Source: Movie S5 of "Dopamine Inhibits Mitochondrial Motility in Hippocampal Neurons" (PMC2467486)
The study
The authors culture rat embryonic (E18) hippocampal neurons, film mitochondria in their axons for two hours before and two hours after adding dopamine or drugs acting on its D1 or D2 receptors, and compare how the mitochondria behave.

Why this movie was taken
It is the untreated "before" recording of a pair; bromocriptine, a D2 receptor agonist (5 µM), was added only afterwards. Mitochondria carry the fluorescent protein MitoEYFP, delivered by lentivirus (green); it shows position and shape, not activity. Single panel, widefield fluorescence, 63x oil objective. The paper gives one frame every 30 s for two hours; the printed clock (apparently h:min:s) runs from 00:00:00 to 01:58:27 in the last usable frame. Imaged axon segments were about 50-80 µm long, roughly 100-150 µm from the soma. The blue lines are drawn on and not explained; they probably mark the analysed axon segment. No scale bar; the soma's direction is not given.

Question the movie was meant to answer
How do individual mitochondria in this axon segment behave over two hours without added drug: which change position, how far, and in which direction?

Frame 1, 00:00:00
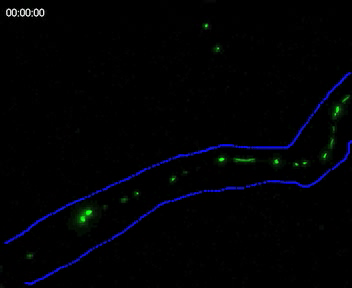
This axon of a cultured hippocampal neuron keeps its mitochondria as separate organelles strung along a thin process, where they supply ATP and buffer calcium far from the soma. Work in other axons shows that kinesin-1, linked through Miro and TRAK adaptors, carries mitochondria outward along microtubules while dynein carries them back, and that anchors such as syntaphilin hold many in place, often near synapses. At any moment most axonal mitochondria are therefore parked, and a minority travel or pause. The experiment asks whether dopamine receptor signalling shifts that balance. This recording supplies the baseline before the D2 agonist.

At the start, MitoEYFP marks roughly 15 to 20 mitochondria in single file, tracing the otherwise unseen axon around its sharp bend. Most are short puncta, one along the straight stretch is a long rod, and several shorter rods lie along the axon beyond the bend. A very bright pair sits at the other end, perhaps clustered or thicker mitochondria, though brightness may also reflect reporter load or focus. Long gaps separate some neighbours. Two spots outside the outline probably belong to another neurite. One frame cannot tell moving from anchored mitochondria, and with the soma's direction unknown, later movement cannot be called anterograde or retrograde.

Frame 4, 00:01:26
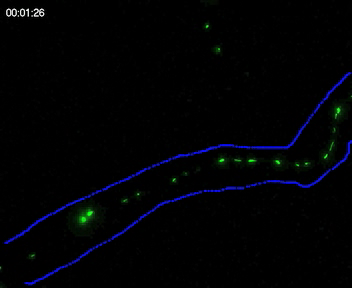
The axon keeps most of its mitochondria in place while a few rearrange, as expected if anchoring dominates and motors engage only some organelles. The puncta along the straight stretch, the bright pair and most mitochondria beyond the bend hold their spacing; the small shift they share with spots outside the axon is field drift.

The long rod shortens and brightens by 00:00:59, then gives way to two short mitochondria with a clear gap by 00:01:26. Drp1-driven fission followed by separation would fit, since their combined length roughly matches the shortened rod. Two overlapping mitochondria sliding past each other would also explain the brightening, so the earlier "long rod" may not have been one organelle.

Beyond the bend, the outermost rod moves steadily away from the bend until only its tip remains in view, probably motor-driven. A faint mitochondrion beside the bright pair disappears by 00:00:26; it may have moved, merged into the pair's glare or left focus.

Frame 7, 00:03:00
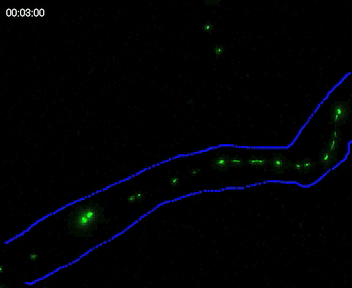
A few mitochondria in this axon now make short moves while most neighbours stay parked, so the baseline includes brief shuttling as well as longer runs. On the far side of the bright pair, one punctum closes most of the gap to its neighbour. A fainter one farther along jumps toward the bend only after 00:02:26, ending as a single spot where two were visible; they may have met, or the faintest may have left focus.

The larger of the two mitochondria left after the "long rod" separated first lengthens toward the bend, then its rear follows by 00:03:00, widening the gap behind it. A motor pulling the front against a drag or tether could do this. Its two bright ends also suit overlapping organelles, which weakens the case for simple fission.

Beyond the bend, a small mitochondrion edges the opposite way along the axon, toward its neighbour, consistent with bidirectional transport. The outermost rod has now left view.

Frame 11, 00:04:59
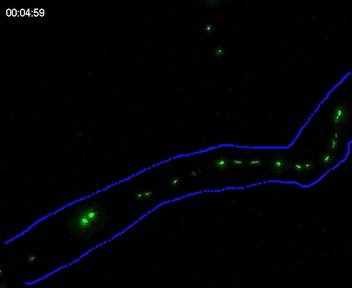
A few of this axon's mitochondria make single quick steps and then park again, as expected when motors engage briefly before anchors or obstacles stop them. By 00:03:26 a short mitochondrion comes free from the bend-facing end of the two-ended rod. By 00:03:59 it is no longer separate and the remaining rod is shorter. It probably reached the next punctum, which briefly looks brighter, but whether it fused, docked or passed by is unresolved. This fits two overlapping organelles pulling apart, though fission of a stretched one remains possible.

Between the bright pair and the straight stretch, the two small puncta also appear one spacing closer to the bend by 00:03:26, then hold. Either both moved together, or the rear one overtook a parked neighbour; 30 s sampling cannot decide. The bright pair separates slightly, supporting two distinct bodies. Most other mitochondria keep their places, so movement remains local and intermittent without added drug.

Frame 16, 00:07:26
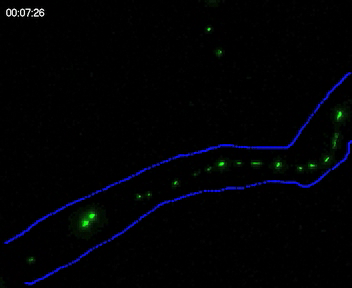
Two small mitochondria now probably pass each other in opposite directions, the clearest sign so far that anchored neighbours need not block traffic. By 06:00 a faint mitochondrion appears between the close pair on the straight stretch and the next punctum. At 06:26 that punctum looks stretched, as if the traveller overlaps it on its way toward the bend. By 06:59 the punctum is compact again and a new spot lies well ahead, just short of the bright punctum. This spot carries about twice the faint traveller's signal, and the rod just past the bright punctum has lost nearly half of its own at the same moment. The rod therefore probably shed the new spot, by fission or by separation of overlapped bodies, and the spot drifts slightly away from the bend by 07:26. The faint traveller is then hidden, perhaps behind the bright punctum. Identities across overlaps remain inferred.

Nearer the bend, the larger size switches from one of two neighbours to the other by 05:26, and their gap later widens. A small mitochondrion may have crossed between them; fission followed by fusion is also possible.

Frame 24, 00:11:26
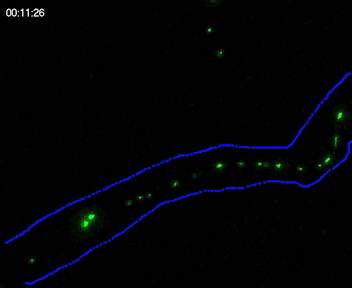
A small mitochondrion in this axon now makes a long run away from the bend, passing parked neighbours one after another. The spot just short of the bright punctum leaves by 07:59, when the faint neighbour behind it looks brighter and stretched. An extra body appears against the next punctum at 08:59, beside the close pair at 09:26, overlapping its far member at 09:59, and beyond it by 11:00, where it stays. One organelle passing four parked ones explains this sequence, though each overlap could hide an exchange of identity. It is probably the body shed by the rod; which motor drives it is unknown.

The faint bend-bound traveller probably continues the other way. The shortened rod briefly brightens and extends toward the bend at 07:59, and at 08:26 a faint body lies just past the next large punctum. Nearer the bend, the larger of the two neighbours stretches to the next rod by 07:59, leaving a small punctum close beside it by 08:59. Partial fusion, fission or overlap could explain the reduced size. Most other mitochondria stay parked.

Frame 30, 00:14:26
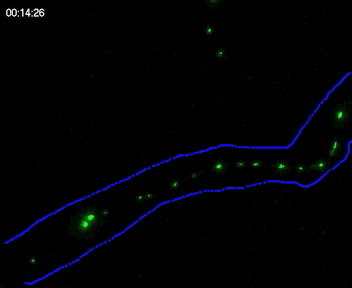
Two small mitochondria now travel in opposite directions at once, so this axon supports traffic both ways without added drug. The one that passed the close pair had only paused: it moves on away from the bend, takes its largest step between 12:26 and 12:59, and then stalls beside the bright pair. Why it stops is unclear; anchoring, motor release or crowding are all possible.

The other probably starts as the faint extension between two puncta near the bend. A faint spot lies past the larger of them at 11:59 and past the next at 12:26. By 12:59 a fragment sits between the two rods beyond the bend, and by 13:26 the farther rod looks longer. The small punctum beside the nearer rod is no longer separate, so either body could be that fragment, and fusion cannot be told from overlap. Both rods then slip back toward the bend, while most other mitochondria stay parked.

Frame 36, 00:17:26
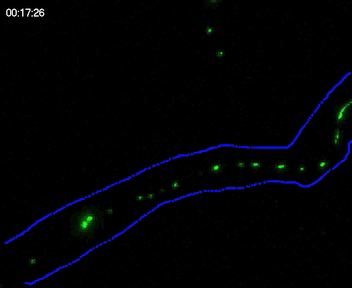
A long mitochondrion now enters this axon from beyond the bend and travels toward the parked ones, adding a larger organelle to the moving minority. Its tip appears at 15:26, advances slowly, and by 17:26 meets the outermost bright mitochondrion in one curved outline; contact, overlap and fusion look alike here. It could be the rod that left earlier, but its identity is lost outside the view.

A small fragment probably makes a much faster run in the same overall direction. The nearer rod beyond the bend is long at 14:59, then shorter with a fragment beside it at 15:26. Faint bodies turn up past successive puncta at 16:00 and 16:26, which fits one traveller, though overlap hides its identity. By 17:26 the faint neighbour beyond the bright punctum has nearly gone and a faint spot sits one punctum farther on, so either could have moved.

The mitochondrion stalled beside the bright pair edges into it by 16:00, then backs away, so it was pausing rather than firmly anchored.

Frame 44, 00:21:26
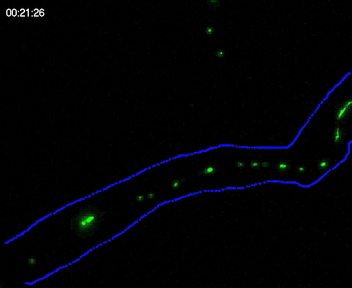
Small mitochondria now move repeatedly in one direction, from beyond the bend toward the bright pair, so a few mobile organelles account for most of the traffic while the parked line persists. The faint spot short of the close pair is gone by 17:59, when a second body appears behind the stalled mitochondrion, supporting a traveller that passed both members. One small body touches the bright pair at 19:00 and none remains separate by 20:00. The pair itself has closed into an almost continuous rod. Fusion is possible, but overlap within its glare looks the same.

Another small body appears on the bend side of the bright punctum at 19:00, touches it at 19:26, and probably emerges beyond it as a tail at 21:00. The punctum itself shifts gradually the same way, so it is not rigidly anchored; drag from the passer or its own motors could move it. Meanwhile, faint fragments between the nearer rod and the bend at 20:00, then farther along the straight stretch by 21:00, suggest another run. The long mitochondrion beyond the bend advances little further.

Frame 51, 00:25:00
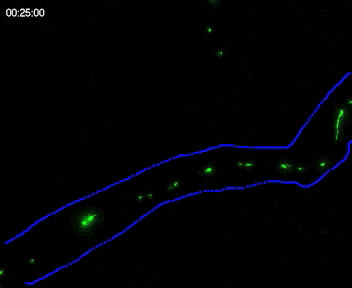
Small mitochondria now run in succession from beyond the bend toward the bright pair, at least three of them. This strengthens the earlier sign of one dominant direction in this axon's traffic, although parked organelles persist. The faint body on the straight stretch has passed both parked neighbours on the bend side of the bright punctum by 22:26, reaches the bright punctum by 23:00 and probably stretches the next punctum at 24:00. Two more follow: one first seen near the bend at 22:00, the other below the nearer rod at 23:00, each appearing beside successive parked neighbours. Shared microtubules and the same motor type would explain this, but overlap still hides identities. The bend-side one of the two neighbours just passed also shifts toward its partner.

Beyond the bend, the curved outline breaks by 24:00 and its outer part shrinks to a spot at the edge, while the bright mitochondrion joins the nearer rod in one outline by 25:00. The long mitochondrion may have withdrawn, favouring contact over lasting fusion, or slid inward past its neighbour. Another mitochondrion comes into view beyond the bright pair, at the opposite end, from 24:26.

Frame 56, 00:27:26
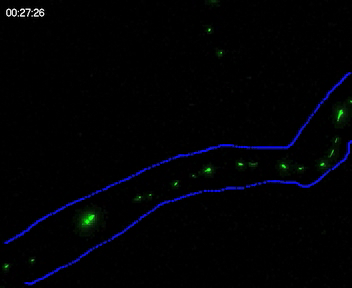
Several mitochondria in this axon move from beyond the bend toward the bright pair, while most parked ones keep their places. Beyond the bend, the single outline breaks into beaded segments by 26:26. By 27:26 two thin rods have advanced toward the bend, leaving the bright mitochondrion behind as a compact body. That favours organelles aligned end to end over lasting fusion, although fission before departure is possible.

On the straight stretch, a small body probably leaves the side of a parked punctum by 26:00, then slows as it nears the next mitochondrion. Another appears just short of the bright punctum at 26:00, as a tail past it at 26:59 and as a separate spot beyond it by 27:26.

Near the close pair, a faint mitochondrion seems to reach the pair, back toward the bend through 26:26, then return and stretch the pair's far end, suggesting a brief switch between opposing motors. Exchange between two organelles could mimic this. Past the bright pair, the newcomer edges toward it, against the main flow.

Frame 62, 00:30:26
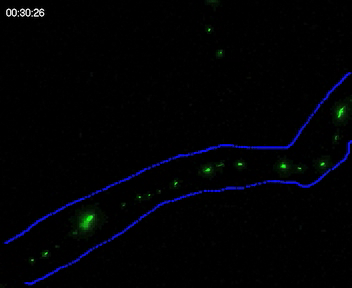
Small mitochondria now run past parked ones along most of this axon, and the traffic continues beyond the bright pair. A thin rod rounds the bend past two parked mitochondria by 28:26 and stretches the next punctum at 29:00, which then looks compact and brighter; docking, overlap and fusion are all possible. Its shorter companion stays behind.

On the straight stretch, another thin body closes on a punctum, merges with its outline, and probably reappears ahead by 30:26, though exchange could hide its identity. One small spot passes the next punctum and the close pair to emerge beyond them by 30:00.

Faint bodies reach the bright pair by 28:26, while others appear on its far side, pass the parked spots and reach the edge of view by 30:00. More follow at 30:26. This weakens fusion as the fate of earlier arrivals; the pair is probably a passing place. Meanwhile, the newcomer crosses its parked neighbour against this flow by 29:00, then largely stalls.

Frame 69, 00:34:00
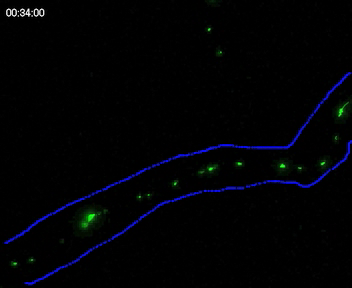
Mitochondria in this axon now mostly slow or pause beside parked neighbours rather than speeding past, so passing appears to involve stops as well as runs. On the straight stretch, the thin rod reaches the bright punctum by 31:00 and is lost in its outline by 31:26. A fainter body emerges on the far side by 34:00, so passage after a few minutes' overlap fits best, but fusion followed by fission remains possible. The punctum itself ends slightly closer to the bend.

Two faint travellers converge short of the bright pair by 31:00. Afterwards a small body slows to rest against it, supporting the pair as a stopping place.

Beyond the pair, the newcomer briefly overlaps its parked neighbour at 31:00, backs off, then approaches slowly and crosses outward by 34:00. Its brightness supports this identity, so its earlier stall ended in reversal, probably through a switch in the dominant motor.

Beyond the bend, the compact mitochondrion gains a thin outward tail, either its own extension or another organelle arriving.

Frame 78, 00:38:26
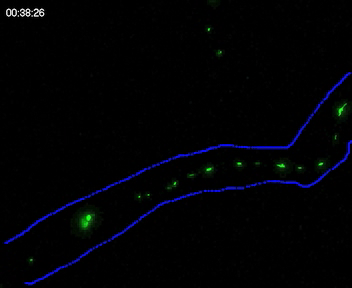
Slow traffic in this axon now runs both ways between the bright punctum and the bright pair, so the flow away from the bend is not exclusive. The thin body beside the bright punctum pulls clear by 36:00, drifts away from the bend and nearly stalls by 37:00, supporting passage or release over lasting fusion.

Beyond it, one mitochondrion probably moves toward the bend. A faint body lies between the bright pair and the close pair at 34:26, stretches the close pair at 35:00, is past both members at 36:00, nears the next punctum by 37:00 and touches it by 38:00. It may be one of the bodies that had rested against the bright pair. Another faint spot probably follows as far as the close pair, where it is lost. A third comes clear of the bend side of the bright punctum at 36:26, passes the next neighbour by 37:00, pauses, and moves on bendward after 38:00. Opposing motors on shared microtubules could explain this mix.

The body resting against the bright pair is no longer separate by 36:00; overlap, fusion or departure could explain it. Farther out, the newcomer leaves view by 35:00, and a faint traveller probably passes the parked neighbour and reaches the edge by 36:00. Most other mitochondria stay parked.

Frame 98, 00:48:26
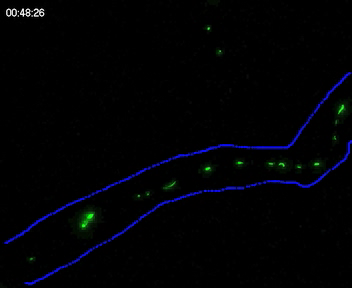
A small mitochondrion probably runs almost the whole visible axon toward the bend in about six minutes, the longest run so far, while slower bodies keep changing places with parked ones. It appears beyond the outer parked spot at 42:26, lies past it at 43:26, reaches the bright pair and emerges bendward by 44:26, touches the close pair at 45:00, lies beyond the bright punctum at 46:00 and rounds the bend to sit between two parked mitochondria by 48:26. The large, regular steps favour one organelle with a persistently engaged motor, though the pair could hide an exchange. Before it, the faint bendward body also rounds the bend, lying past it at 39:26 and touching the bright mitochondrion beyond at 40:00.

Short of the bright punctum, the slower bendward body passes its neighbour and overlaps the stalled thin one by 42:00. The thin one is compact again by 43:26, then moves away from the bend and disappears into the next punctum by 47:00. The long curved outline at 48:26 suits two organelles lying side by side, though fusion is possible.

Nearer the bend, a rod extends away from the bend and a short mitochondrion is separate there by 48:26, through fission or the parting of overlapped bodies. The bright pair resolves into three lobes by 40:00, and a faint body beside it ventures bendward by 42:00 and returns by 43:26.

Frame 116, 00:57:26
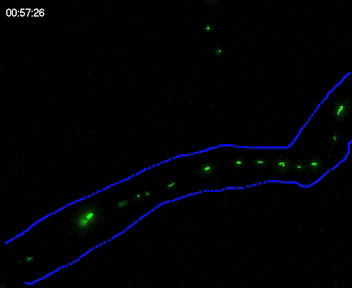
One mitochondrion in this axon creeps past two parked neighbours and comes out still separate, good evidence that long contacts here can be passing rather than lasting fusion. The curved outline short of the bright punctum is compact by 50:00, when a thin body lies against the close pair. It bridges both members at 51:26, reaches past the far one by 54:26 and is clear of them by 57:26. This slow passage could reflect drag, crowding or repeated motor detachment.

A small body leaves the far side of the bright pair at 51:26 and nears the outer parked spot at 53:00. By 54:26 one organelle lies beyond that position, so it passed the parked one or replaced it. Another faint body touches the pair by 56:00 and is then lost in it.

Beyond the bend, the small mitochondrion probably slips outward past the bright one, which looks elongated to the edge at 50:00 and compact afterward. Nearer the bend, the short mitochondrion drifts away from its rod, then slows.

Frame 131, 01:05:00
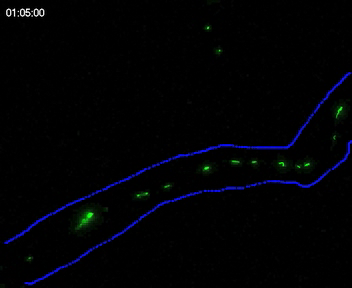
A thin mitochondrion makes a long sustained run away from the bend, probably passing nine parked neighbours in about seven minutes, so the crowded axon permits efficient transport in this direction too. It comes into view outside the bright mitochondrion beyond the bend at 58:00, overlaps it and pulls clear at 59:00, rounds the bend by 01:00:00 and lies against the hooked punctum at 01:01:00. A thin body protrudes past another punctum at 01:02:26, one trails the mitochondrion before the close pair at 01:04:00, and the pair looks bridged at 01:05:00. The fairly even pace suggests a continuously engaged motor, though overlaps could hide exchanges.

As it passes, the rod nearest the bend shifts the same way, and the protruding punctum stays elongated. Drag, their own motors or, in the punctum, exchange of membrane could explain this.

The earlier creeping mitochondrion reaches the bright pair by 01:00:00 and is lost in it. By 01:05:00 the pair extends outward, which fits passage, but a faint body also lies on its bend side, so reversal is possible.

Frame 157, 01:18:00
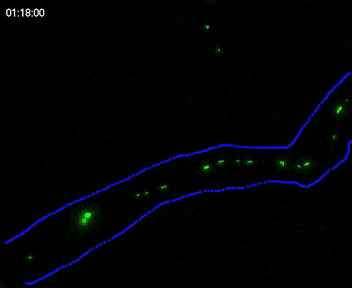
Fast traffic continues both ways before slower rearrangement takes over. The long-distance traveller clears the close pair, lies against the bright pair at 01:06:00 and is lost in it by 01:06:26, so the pair again acts as a stopping or hiding place. The mitochondrion extending from the pair's outer side leaves just ahead of it: already separate at 01:06:00, it lies beside the outer spot at 01:07:00 and leaves view after 01:08:00. Both are visible at once, so the departing one is not the traveller running straight through.

A faint body, probably the one last seen on the pair's bend side, travels toward the bend. It touches the punctum past the close pair at 01:07:00, lies short of the bright punctum at 01:08:00, near the hooked punctum at 01:09:27 and beyond the bend by 01:11:27. It is dim, and overlaps could hide an exchange.

Nearer the bend, the rod beside the bright punctum becomes two bodies by 01:13:27. One settles close to the bright punctum by 01:16:00, while the smaller stays behind. Fission or separation of overlapped mitochondria would fit. Most others remain parked.

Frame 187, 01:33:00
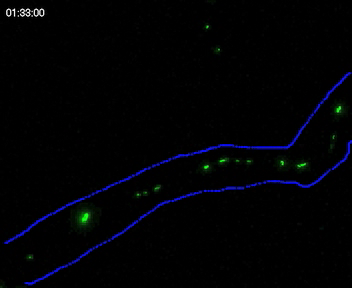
Small mitochondria still travel both ways past parked neighbours, and several parked ones end up changed after overlapping a moving body. A thin one protrudes from the bright pair toward the bend at 01:20:27, pulls clear and overlaps the close pair by 01:22:27. At 01:23:00 a faint, elongated body lies just short of the bright punctum, and by 01:24:00 a parked mitochondrion on the straight stretch has gained a bendward tail. One fast motor-driven run best links these positions.

The movement then turns slow and goes the other way. The tailed mitochondrion bridges to its outer neighbour at 01:28:00, then looks compact, and the rod beyond is longer from 01:30:27 and still two-ended at 01:33:00. The runner reversing and stopping at the rod would fit, although a different organelle could produce the same sequence. The bright pair's two lobes have meanwhile drawn close together; overlap or fusion there remains possible.

Near the bend, the rod that has been creeping away from it meets its small neighbour by 01:22:27, and the two then share one outline, through contact, overlap or fusion. Beyond the bend, a faint body at 01:23:00 lies nearer the bend by 01:24:00, then is lost; another appears there by 01:33:00.

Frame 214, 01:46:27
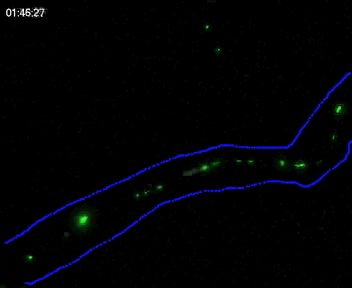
Most mitochondria in this axon stay parked, but the parked sites still receive and release visitors. The two-ended rod just short of the bright punctum moves away from the bend, has nearly closed the gap by 01:37:27 and then stays close, looking thinner and dimmer by 01:46:27. From 01:42:00 a faint body protrudes from the far side of the bright punctum, and it reaches farther away from the bend by 01:46:27. The visitor thought to have stopped at the rod has therefore probably moved on past the punctum, which favours overlap over lasting fusion.

At the outer end, a new mitochondrion comes into view by 01:39:00, creeps toward the outer parked spot and merges with it by 01:42:27. That spot then carries over one and a half times its earlier signal, so the newcomer has probably docked or lies over it. Another faint body appears between this spot and the bright pair by 01:42:00, its origin unseen.

Beyond the bend, the fainter of two small mitochondria is gone by 01:35:00, and a faint body lies beside the rod nearest the bend from 01:37:27 onward. A short motor-driven move followed by stalling would explain this, but areas of the recording repeat unchanged for minutes here, so apparent pauses are uncertain.

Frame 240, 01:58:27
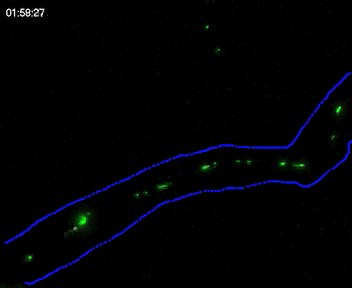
A slow mitochondrion clears the bright punctum and creeps away from the bend, ending the baseline as it began: mostly parked organelles with brief, uneven transport among them. By 01:48:27 the rod behind the punctum has shrunk to a small spot, and an elongated body lies separately ahead. It barely advances until 01:55:00, then overlaps the next punctum by 01:57:27. A visitor leaving the rod and passing the bright punctum fits best. Intermittent motor engagement or crowding could explain its slowness, although repeated picture areas may exaggerate the pause. Whether it will pass, dock or fuse is unresolved at the end.

The bright pair stretches toward the bend by 01:48:27, then shows a small side body there from 01:55:00. On its outer side, a faint mitochondrion already waits at 01:48:27, lies slightly closer by 01:55:00, and is joined by a brighter spot against the pair at 01:58:27. The pair's site is thus probably still a stopping place, now approached or left on both sides. At the outer end, the parked spot keeps the signal it gained from the newcomer. Near the bend, the faint body beside the rod is no longer visible by 01:48:27, perhaps lost in that rod's outline. Most others hold their places.

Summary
This axon keeps most mitochondria parked while a few small ones travel past them. Known transport involves kinesin and dynein on microtubules opposed by anchors; MitoEYFP shows only the organelles. By 00:01:26 the long rod had separated into two, through fission or the parting of overlapped bodies. At about 00:07 a rod probably shed a small mitochondrion that ran away from the bend to the bright pair by 00:14, crossing a fainter one heading bendward. Between about 00:15 and 00:30 successive small mitochondria moved from beyond the bend toward the bright pair. From about 00:34 long runs went both ways: one mitochondrion probably crossed nearly the whole segment toward the bend (00:42–00:48), and another ran from beyond the bend to the bright pair (00:58–01:06). Later movement was mostly slow, including a mitochondrion creeping past the bright punctum from about 01:42 and a newcomer joining the outer parked spot. Long overlaps often ended in separation, so passing explains many contacts better than lasting fusion.

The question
Partly answered. The outer bright mitochondrion, the bright pair's site and most of the close pair's stretch stay occupied throughout (compare 00:00:00, 00:57:26 and 01:58:27), after allowing for drift shared with the two spots outside the axon. Small mitochondria move most. The longest bendward run covers about nine tenths of the visible segment in six minutes (00:42–00:48), the longest run the other way about two thirds in eight (00:58–01:06). If the segment is 50–80 µm, the first averages roughly 0.1–0.2 µm/s. Runs away from the bend dominate the first half hour. Afterwards direction is mixed, with further bendward runs at 00:36–00:40, 01:05–01:12 and 01:20–01:24. Identities stay uncertain because overlaps hide them and organelles leave view, and late in the recording repeated picture areas may conceal faint, fast movers. Without the soma's direction or a scale bar, neither anterograde transport nor precise distance can be assigned. This baseline says nothing about bromocriptine's effect.

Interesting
1. "Parked" mitochondria also creep away from the bend. The bright punctum shifts mainly in the first 27 minutes, then holds. The rod nearest the bend moves early and again until about 01:05; the large punctum past the close pair moves mostly after 00:48. Each shifts by about 4–6% of the visible segment beyond drift. The shifts are fairly certain, the cause unknown: passing traffic might drag them, or anchors might release briefly. Fast imaging with and without syntaphilin could test this.

2. Travellers repeatedly pause at occupied sites, especially the bright pair, where runners arrive as others leave (01:06). In zebrafish sensory axons, moving mitochondria also pause more often near a stationary one [PMC6579510]. These may be crowded or narrow places, synapses, or sites of local calcium arrest. Moderately sure of the pausing; overlap may exaggerate it. Synaptic and calcium markers, with calcium-insensitive Miro, would help.

3. The bright pair draws from two spaced lobes into a compact body, and other parked mitochondria change shape or signal after visits, such as the outer spot, which stays brighter after a newcomer reaches it at 01:42. This could be fusion, content exchange or simple overlap. Low confidence. Photoactivating one mitochondrion's matrix label and watching for transfer would distinguish them.

